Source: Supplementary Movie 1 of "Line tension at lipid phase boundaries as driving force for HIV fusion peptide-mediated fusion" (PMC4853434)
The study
The authors use cell-free lipid membranes, including giant unilamellar vesicles (GUVs), large unilamellar vesicles (LUVs, small liposomes) and supported bilayers, to test how lipid composition and coexisting liquid-ordered (Lo) and liquid-disordered (Ld) domains affect binding and fusion mediated by the HIV gp41 fusion peptide (HIV-FP).

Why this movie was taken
It accompanies binding experiments on supported bilayers, using a free-standing vesicle instead. LUVs of brain PC/brain PS (3:1) were preincubated with HIV-FP and added to a phase-separated GUV of DPPC/DOPC/DOPS/cholesterol (2:1:1:1). Epifluorescence, one greyscale panel, with no printed labels or clock. The dyes are not stated for this movie; elsewhere in the paper GUVs carry 0.1 mol% rhodamine-PE and LUVs used on supported bilayers carry DiD. Total time 20 s over 100 frames (about 0.2 s apart); each frame is 35 x 35 µm (about 0.25 µm per pixel).

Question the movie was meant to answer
Do the peptide-carrying liposomes bind to the GUV, and if so, where on its surface are they and how do they behave over time?

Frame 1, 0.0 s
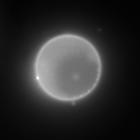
The system is a cell-free stand-in for HIV entry: a giant vesicle, here about 16 µm across, plays the host membrane, while PC/PS liposomes carrying the gp41 fusion peptide play the virus. In the virus, this short hydrophobic segment inserts into the target bilayer and helps drive its merger with the viral envelope. In the vesicle, saturated DPPC packs with cholesterol into a liquid-ordered phase, leaving unsaturated DOPC and DOPS mostly in a liquid-disordered one. Both remain fluid, but line tension from their mismatch at the boundary favours large, rounded domains. The experiment asks whether the liposomes bind, and whether they prefer one phase or the boundary.

The vesicle is already phase-separated, with one large dim domain facing us within a brighter surround. If the dye is rhodamine-PE, which usually favours disordered membrane, the dim domain is probably liquid-ordered. Particles, probably liposomes or their clusters, are already present: a very bright one sits on the rim beside the brighter phase, and small puncta stud the rim flanking the dim domain. A blurred spot overlies that domain, but epifluorescence cannot tell whether it touches the near or far membrane. One frame cannot separate binding from chance contact, nor docking from fusion.

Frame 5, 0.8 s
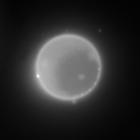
The liposomes on the vesicle's rim are behaving like particles held to a membrane: they stay with it while still moving a little. The very bright one shifts only about 0.5 µm along the rim, perhaps because it is a cluster or has several peptide contacts. A free liposome about 100 nm wide would typically move several µm in this time and could leave focus.

The blurred particle over the dim domain wanders about 1.4 µm in uneven, changing steps and remains over that domain. Slow diffusion in a membrane would do this, but so would a larger particle drifting inside the vesicle; its blur shows only that it lies away from the plane in focus.

Puncta persist along the rim flanking the dim domain, with another now clearer farther along it, either arriving or moving into focus. This hints at binding near the domain edge, but blur hides the edge itself. A speck well outside the vesicle also barely moves, so staying put alone does not prove binding. The vesicle keeps its size and both phases. No particle visibly spreads its dye into the membrane, so fusion is not evident.

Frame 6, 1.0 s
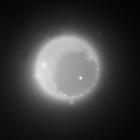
The liposomes now look more closely associated with the domain boundary. The focus has shifted from the vesicle's equator towards one cap, so these puncta have come into view and need not have just arrived. Several line parts of the now sharper edge of the dim domain, with a cluster on one flank and separate spots along another, while much of the remaining edge looks bare. The thickness mismatch and packing defects at an Lo/Ld boundary could give the fusion peptide an easier place to insert; elastic theory predicts that such an edge attracts fusion peptides, which in turn lower its line tension (PMC5983600).

The particle over the dim domain, now sharp and intense, moves only about 0.3 µm. It comes into focus together with beads close to the rim, roughly 4 µm above the equator, whereas a spherical membrane over its position would lie about 7 µm up. It is therefore probably inside the vesicle, perhaps a trapped vesicle or debris, unless the domain is flattened. Another particle sits over the bright phase where a faint blur was before, and may be attached there.

The rim particle's dimming fits defocus, so it is not evidence of fusion or dye loss.

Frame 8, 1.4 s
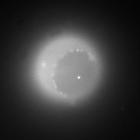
The liposomes are bound along much more of the domain boundary than it first seemed. As focus moves further towards the cap, stretches of the dim domain's edge that looked bare at 1.0 s come into view with liposomes on them: a short row along one side and a bead-like string on the opposite flank. Those stretches were simply out of focus, so this is not new binding. Liposomes near the equator blur out for the same reason.

The clearest liposome in the row moves only about 0.3 µm over 0.2 s and remains on the edge, and the cluster beside it also keeps its place. This fits particles held at the Lo/Ld boundary, where leaving would restore exposed mismatch, although 0.4 s is too short to show trapping. The edge between liposomes looks slightly angular; bound peptide may be lowering line tension, but pixelation could look similar.

The bright particle over the dim domain moves about 0.4 µm overall without reaching the edge. No dye visibly spreads from any liposome.

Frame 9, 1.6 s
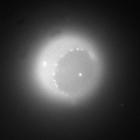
Liposomes held at the Lo/Ld boundary are staying with it. The clearest liposome in the row moves about 0.3 µm, but the neighbouring edge shifts with it, so it remains on the boundary. Pinning would produce this: sliding along the edge is allowed, whereas leaving it costs energy. One step cannot establish trapping. The particle over the bright phase moves about 0.4 µm and also stays off the edge.

In the same 0.2 s, the particle over the dim domain jumps about 0.8 µm without reaching the edge. It is losing sharpness just as beads nearer the cap gain it, although it lies about as far from the vesicle's centre as they do. That supports a position deeper than the membrane, probably inside the vesicle, so its freedom says little about how unpinned liposomes move.

More liposomes now resolve as separate beads along the edge, mostly where faint spots already lay, so sharper focus explains them better than new binding. The edge now looks smoothly curved, so its angular look at 1.4 s was probably pixelation, not lowered line tension.

The puncta persist as compact spots, without the loss expected of full fusion. The overall brightening cannot test dye transfer, because each image seems scaled to its own brightest spot.

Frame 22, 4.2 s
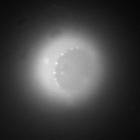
Liposomes bound at the Lo/Ld boundary now look trapped there: for 2.6 s several distinct beads on the best-focused flank stay on the edge, in the same order and with spacings of roughly 1.5 to 2.7 µm changing by only about one pixel. They shift about 0.3 to 0.4 µm together with the edge, so the boundary probably carries them. My earlier remark about sliding along the edge gains little support; several peptide contacts per liposome, or crowding and repulsion between neighbours, might limit it.

The particle over the dim domain travels about 1.9 µm, mostly in the first second, then blurs away while edge beads nearer the cap stay sharp. This again places it deeper, probably inside the vesicle. The particle over the bright phase is blurred too, so defocus explains the fading better than fusion. Another faint particle appears about 2 µm inside the edge, moves slowly and has not joined it, so slow motion alone does not identify boundary trapping; its membrane is uncertain.

Edge puncta persist without visible dye spread: this is stable docking, with no sign of full fusion.

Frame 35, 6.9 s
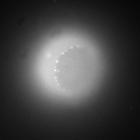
The boundary still holds its liposomes, and a liposome may now be approaching it from the domain interior. The faint particle inside the dim domain closes steadily on the edge, from about 2 µm to 0.8 µm from the nearest bead. My 4.2 s remark that it never joins the edge therefore needs softening: it has not joined, but it is approaching. If it sits on this membrane, liposomes could bind within a phase, diffuse in two dimensions and reach the Lo/Ld edge as a sink; a chance approach, or overlap from another depth, remains possible.

The clearest four beads keep their order and their spacings to within about one pixel, while creeping roughly 0.3 to 0.65 µm together, mostly along the edge. Such shared motion fits the domain turning or the vesicle drifting better than independent sliding. The bright-phase particle moves about 1.5 µm in a similar direction without nearing the edge, so not every particle is captured. No bead visibly loses dye into the membrane, so docking without evident fusion continues.

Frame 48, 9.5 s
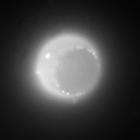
The liposome-bearing boundary extends around much of the dim domain, with stable binding rather than a redistribution of particles. Focus is moving back from the cap towards the equator, so the beads on the near-cap flank blur while those farther down the vesicle sharpen: first a row along one shoulder together with a pair on the opposite flank, then a clustered arc near the rim. That pair keeps its spacing of about 1.3 µm for roughly 2 s, again fitting liposomes pinned to the Lo/Ld edge.

The bright-phase particle sharpens with membrane at a similar distance from the vesicle's centre, supporting attachment to this same hemisphere. It shifts only about 0.25 µm in 2.6 s and stays off the edge, so binding is not exclusive to the boundary; a large cluster or many contacts might slow it.

The approaching interior particle lingers within about 1 µm of a bead for some 0.6 s before that region blurs, leaving capture unresolved. No visible dye spread accompanies the fading beads, so defocus explains it better than fusion.

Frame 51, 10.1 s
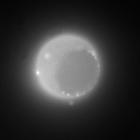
The liposomes at the Lo/Ld boundary stay docked as focus moves down towards the equator, bringing lower stretches of that boundary into view. The pair keeps its spacing of about 1.3 µm and shifts by only about one pixel. Beside it, a faint smear resolves into a third bead, and on the opposite flank the clustered arc continues as fainter beads down the rim. These sharpen in place, so they were probably already bound.

A bright particle also sharpens on the rim of the bright phase, well away from the visible edge, without moving. It may be the bright rim particle from the start, and it again shows that binding is not exclusive to the boundary. The other bright-phase particle blurs in place, as expected if it sits nearer the cap.

Just outside the vesicle, a faint particle moves about 1.1 µm along the rim, more freely than the docked beads; contact is uncertain. Both phases dim together as the rim particle sharpens, most likely because each image is scaled to its brightest spot, so this reports neither dye exchange nor fusion.

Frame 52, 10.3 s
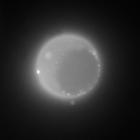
The liposomes docked at the Lo/Ld boundary hold their places while the focus drops a little further towards the equator. The close pair keeps its spacing of about 1.3 µm, and on the opposite flank, beads farther down the rim become more distinct. The third bead beside the pair dims and merges into a short, uneven row of spots along the edge. Because the pair softens too and no bright patch spreads from that bead, defocus or a small movement explains this better than dye release by fusion.

The bright rim particle stays attached away from the visible edge, shifting only about 0.3 µm. The particle just outside the vesicle also moves about 0.3 µm, after 1.1 µm in the preceding interval, and remains close by. It could be tethered or weakly adhering, but one small step does not establish contact.

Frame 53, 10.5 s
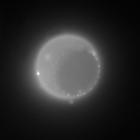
The liposomes docked along the Lo/Ld boundary stay in place as the focal plane drops a little further. The uneven row that the third bead had merged into now resolves into at least four spots about 1 to 1.6 µm apart. Their return as separate particles makes defocus or small movements the better reading of that earlier blurring, and argues against dye release by fusion. Meanwhile one of the close pair fades almost completely and the other dims; the pair sits slightly farther in from the rim than the sharp row, so it probably lies nearer the cap and is leaving focus first.

On the opposite flank the beads keep their order and shift about 0.2 to 0.3 µm. The bright rim particle moves about 0.4 µm in roughly the same direction, so part of this is probably vesicle drift. It remains bright and compact, away from the visible edge.

The particle just outside again moves only about 0.3 µm and now appears joined to the rim by a faint haze. Weak adhesion is more plausible, but overlapping blur could look the same.

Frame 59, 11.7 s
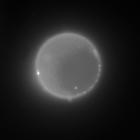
The boundary liposomes stay docked while one particle behaves quite differently. As focus sinks nearer the equator, the shoulder cluster and most of the row beside the former pair blur in place, while beads on the rim between them sharpen. One spot from that row instead leaves it: it makes uneven steps of about 0.2 to 1 µm and ends about 1.3 µm away, over the dim domain. My 10.5 s count of the row therefore probably included a particle that was not pinned.

That particle stays sharp while the bright-phase particle, equally far from the vesicle's centre in projection, is strongly blurred. On a sphere both cannot lie on the same cap, so the moving one may lie inside the vesicle; a less spherical shape could also explain this.

The outside particle stays nearby for 1.2 s, then closes roughly 0.6 µm onto the rim. That strengthens the case for adhesion, although no dye visibly spreads.

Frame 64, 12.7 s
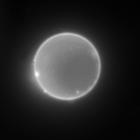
Liposomes look much sparser on the bright phase than along the Lo/Ld boundary. Focus has reached the equator, where the membrane forms a nearly continuous bright ring. Even the side next to the dim domain is bright, so that domain probably ends just above this plane, and its beads blur as focus passes below them. The ring, about 50 µm around, shows only the bright particle and one or two faint puncta, although its brightness could hide dim liposomes.

The mobile particle moves outward about 1.1 µm yet stays fairly sharp. On this near-spherical vesicle, membrane at its position would lie over 4 µm from the equator, which strengthens the case that it is inside. It may be trapped debris rather than a liposome, although its slow motion suggests something large or restrained.

The outside particle fades into the rim's haze, leaving adhesion unresolved. The whole ring brightens with focus, not from one docked liposome, so fusion is still not evident.

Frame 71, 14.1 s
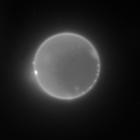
The liposomes on the rim beside the dim domain have stayed docked: after blurring at 12.7 s, they resolve as a beaded row, with at least four spots about 0.7 to 1.6 µm apart. The rim dims and the vesicle's outline shrinks slightly, so focus has probably moved back towards the cap, to the level where beads last appeared on this flank. Many liposomes arriving together is less likely, and the row fits an Lo/Ld edge lying just above the equator, though the edge itself is not resolved here.

The particle thought to be inside comes within about 1 µm of the rim, then blurs. A faint spot, probably the same particle, then lies about 1 µm farther in, so its approach did not lead to visible capture.

On the bright phase, the large particle remains compact, shifting about 0.5 µm along the rim, and a nearby punctum sharpens. Binding there stays sparse, and the rim-wide dimming gives no evidence of fusion.

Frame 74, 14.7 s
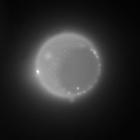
The liposomes on the Lo/Ld boundary remain docked, and the boundary re-emerges with its beads as focus rises from the equator towards the cap. The shoulder cluster, blurred since 11.7 s, resolves again as at least three spots about 1 µm apart, and a short row sharpens on the opposite flank of the dim domain. The rim beads between them fade. Recurring clusters on the same flanks fit a lasting coat better than continual exchange, although individual liposomes cannot be matched across the gap. The domain's inner edge is still too blurred to call bare.

The mobile particle jitters about 0.4 to 0.6 µm between frames with little net progress, staying roughly 1.4 µm from the nearest bead. It now sharpens alongside the beads, so this view alone does not show whether it is inside the vesicle.

A faint bump emerges just outside the rim near the beaded row, probably a loosely adhering liposome or cluster, though a membrane bud is possible. No bead visibly releases dye.

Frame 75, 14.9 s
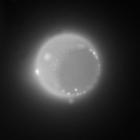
The liposomes on the Lo/Ld boundary remain docked as focus rises further towards the cap, exposing more of the beaded edge. One bead beside the bright phase sharpens in place, and another appears about 1.6 µm farther along the edge, where little was resolved before. This is better explained by focus than by binding within 0.2 s. The shoulder cluster keeps its arrangement, shifting only about 0.2 µm. The bright-phase particle also sharpens while the large rim particle softens, as expected if the former sits nearer the cap.

The mobile particle steps about 0.65 µm, mostly parallel to the row, and stays roughly 1.2 µm from its nearest bead. Passing this close without capture suggests that any attraction to the edge is short-ranged, or that the particle lies at another depth.

The outside bump moves about 0.4 µm outward into a rounder spot, favouring a loosely tethered liposome over a broad membrane bud. No bead loses its compact shape, so there is no local sign of fusion; the general brightening is probably image scaling.

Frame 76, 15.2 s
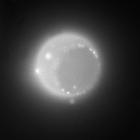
The liposomes stay docked on the Lo/Ld boundary, and the rising focus exposes more of the coat nearer the cap. A faint patch on the dim domain's edge, about 2 µm from the shoulder cluster, resolves in place into a double-lobed spot, probably two or more liposomes that were already bound. The shoulder beads keep their order, and the two clearest beads on the opposite flank sharpen while shifting 0.2 µm or less. The edge facing the bright phase still shows no distinct beads, but it remains soft.

The mobile particle steps about 0.8 µm inward, away from the row, again uncaptured. It dims and blurs while the bright-phase particle, about equally far from the vesicle's centre, sharpens. That opposite response to focus again favours a position inside the vesicle, although the particle may have changed depth as it moved.

The outside particle moves only about 0.3 µm and stays close, consistent with tethering. No bead spreads into a bright patch, so there is still no local sign of fusion.

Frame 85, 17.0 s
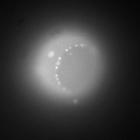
The liposomes occupy the Lo/Ld boundary on its near-cap side too, so the bound coat is much more extensive than the equatorial views showed. As focus rises, the edge facing the bright phase changes from a smear to a beaded line: by 17.0 s about eleven spots trace roughly 15 µm of boundary, about 0.9 to 2.7 µm apart. Parts farther from the cap sharpened first and parts nearer it last, so this is focus sweeping over bound liposomes, not mass arrival. Mismatch at the edge probably favours peptide anchoring there.

From 16.6 to 17.0 s the beads keep their order. The bright-phase particle drifts about 0.8 µm towards the edge yet remains over 2 µm away. A dim particle becomes visible about 1.4 µm from a shoulder bead, on the dim-domain side. The mobile particle blurs out uncaptured.

The outside particle stays distinct after the rim blurs, so it probably lies above the rim, away from the curving membrane; this weakens my tethering reading. No bead spreads into a patch, so there is no evidence of fusion.

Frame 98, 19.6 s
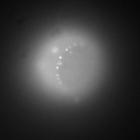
The liposomes end this stretch still docked on the Lo/Ld boundary, now with the clearest evidence that the edge itself holds them. Over 2.6 s the five best-resolved beads keep their order, move about 0.35 µm or less, and hold spacings of roughly 1 to 2.7 µm to within about a pixel. Meanwhile the bright-phase particle travels about 1.2 to 1.4 µm in the same cap, roughly along the edge, staying about 2.3 µm from the nearest bead. Vesicle drift cannot explain that difference; pinning at the boundary can, and this particle stays uncaptured. The dim particle on the domain side hovers between about 1.2 and 1.7 µm from the shoulder bead, also without joining, if it lies on this membrane.

One bead between two steady neighbours keeps changing shape, from a smear to an arc about 1 µm across to a short bar. It is probably a small cluster, or a loosely held liposome jiggling between crowded neighbours; the gap around it creeps from about 2.4 to 2.7 µm, so a little sliding is possible.

The beads farthest from the cap and the outside particle fade as focus rises, leaving its adhesion unresolved. No bead visibly spreads dye, so the movie shows stable boundary docking, but cannot exclude hemifusion or slow lipid exchange.

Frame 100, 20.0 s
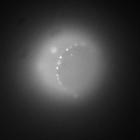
The liposomes remain docked on the Lo/Ld boundary: the three brightest beads shift only about 0.1 µm in 0.4 s, and no dye visibly spreads from them. The domain edge sharpens into a smooth curve through the beads, directly supporting their placement at the phase boundary.

The dim particle beside the brightest bead near the shoulder behaves differently. It moves inward over the dim domain in two steps totalling about 0.6 µm, and its distance from that bead grows from about 1.3 to 1.8 µm. It is not escaping the edge: it has hovered inside the dim domain, 1.2 to 1.7 µm from that bead, since about 17 s, so this step barely exceeds its usual wandering. If it lies on this membrane, it is a liposome diffusing in the dim phase close to the edge without being captured for 3 s.

The loosely held cluster again changes shape without leaving its neighbours. The bright-phase particle drifts about 0.3 µm away from the edge. The outside particle, which I said was fading, is clearer and about 0.9 µm closer, but adhesion remains unproven.

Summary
Peptide-carrying liposomes sit on a giant vesicle whose membrane has separated into two fluid phases. Where the phases meet, differences in thickness and packing probably give the gp41 fusion peptide an easier place to insert, so liposomes are held along the boundary. They are already present at 0.0 s. From 1.0 to 4.2 s, focus climbs to the cap and reveals beads on the edge of the dim, probably liquid-ordered domain. From about 7.9 to 12.7 s it sinks to the equator, showing beads on lower stretches; from 14.1 to 20.0 s it returns to the cap, tracing about 15 µm of beaded edge at 17.0 s. Their appearance follows focus, so mass arrival is unlikely. The beads keep their order, and their spacing to about one pixel, over 2.6 s windows, while a bright-phase particle moves 1.2 to 1.4 µm. A brighter particle seen over the dim domain at 1.0 to 1.6 s, and the mobile one at 10.5 to 15.2 s, come into focus too deep for the cap membrane and are probably inside the vesicle. No bead visibly spreads dye.

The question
The liposomes bind, mostly along the boundary between phases, and remain docked. The movie answers clearly for location and short-term behaviour, best at 4.2, 17.0, 19.6 and 20.0 s, where the edge and its beads are sharp together. At 10.5 and 14.7 s beads also flank the lower parts of the domain. Binding is not exclusive: two bright particles stay on the bright phase. The answer is partial in other respects. Binding began before filming, nothing without peptide is shown, phase identities are inferred from dye brightness, and beads cannot be matched individually across focus gaps. Each image seems scaled to its own brightest spot, so overall brightness cannot report dye transfer. Hemifusion or slow lipid exchange cannot be excluded.

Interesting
First, neighbouring beads hold gaps of roughly 1 to 2.7 µm and mostly creep together instead of sliding independently, although the gap around one loose cluster widened from about 2.4 to 2.8 µm between 17.0 and 20.0 s. Multiple peptide contacts, repulsion or crowding could cause this. The order is clear over seconds; the cause is a guess. Vary peptide and salt, and track beads at fixed focus.

Second, capture by the edge looks short-ranged. One faint interior particle closed from about 2 to 0.8 µm from a bead by 6.9 s, its capture unresolved; another hovered 1.2 to 1.8 µm from a bead from 17.0 to 20.0 s without joining. The bright-phase particle stayed over 2 µm away. Confidence is low, because depth is unknown. Three-dimensional tracking with sized, two-colour liposomes would test it.

Third, docking persists without visible fusion, so boundary binding may not suffice for rapid merger. In the paper's companion movie of DPPC-containing supported bilayers, pale patches of liposome dye appear among the docked spots; no bead here does that, though the labelled membrane might hide it. Confidence is moderate for absent full lipid mixing at visible beads, low for hemifusion. Separate lipid and contents dyes, filmed from liposome addition, would distinguish these, with peptide-free and single-phase controls.

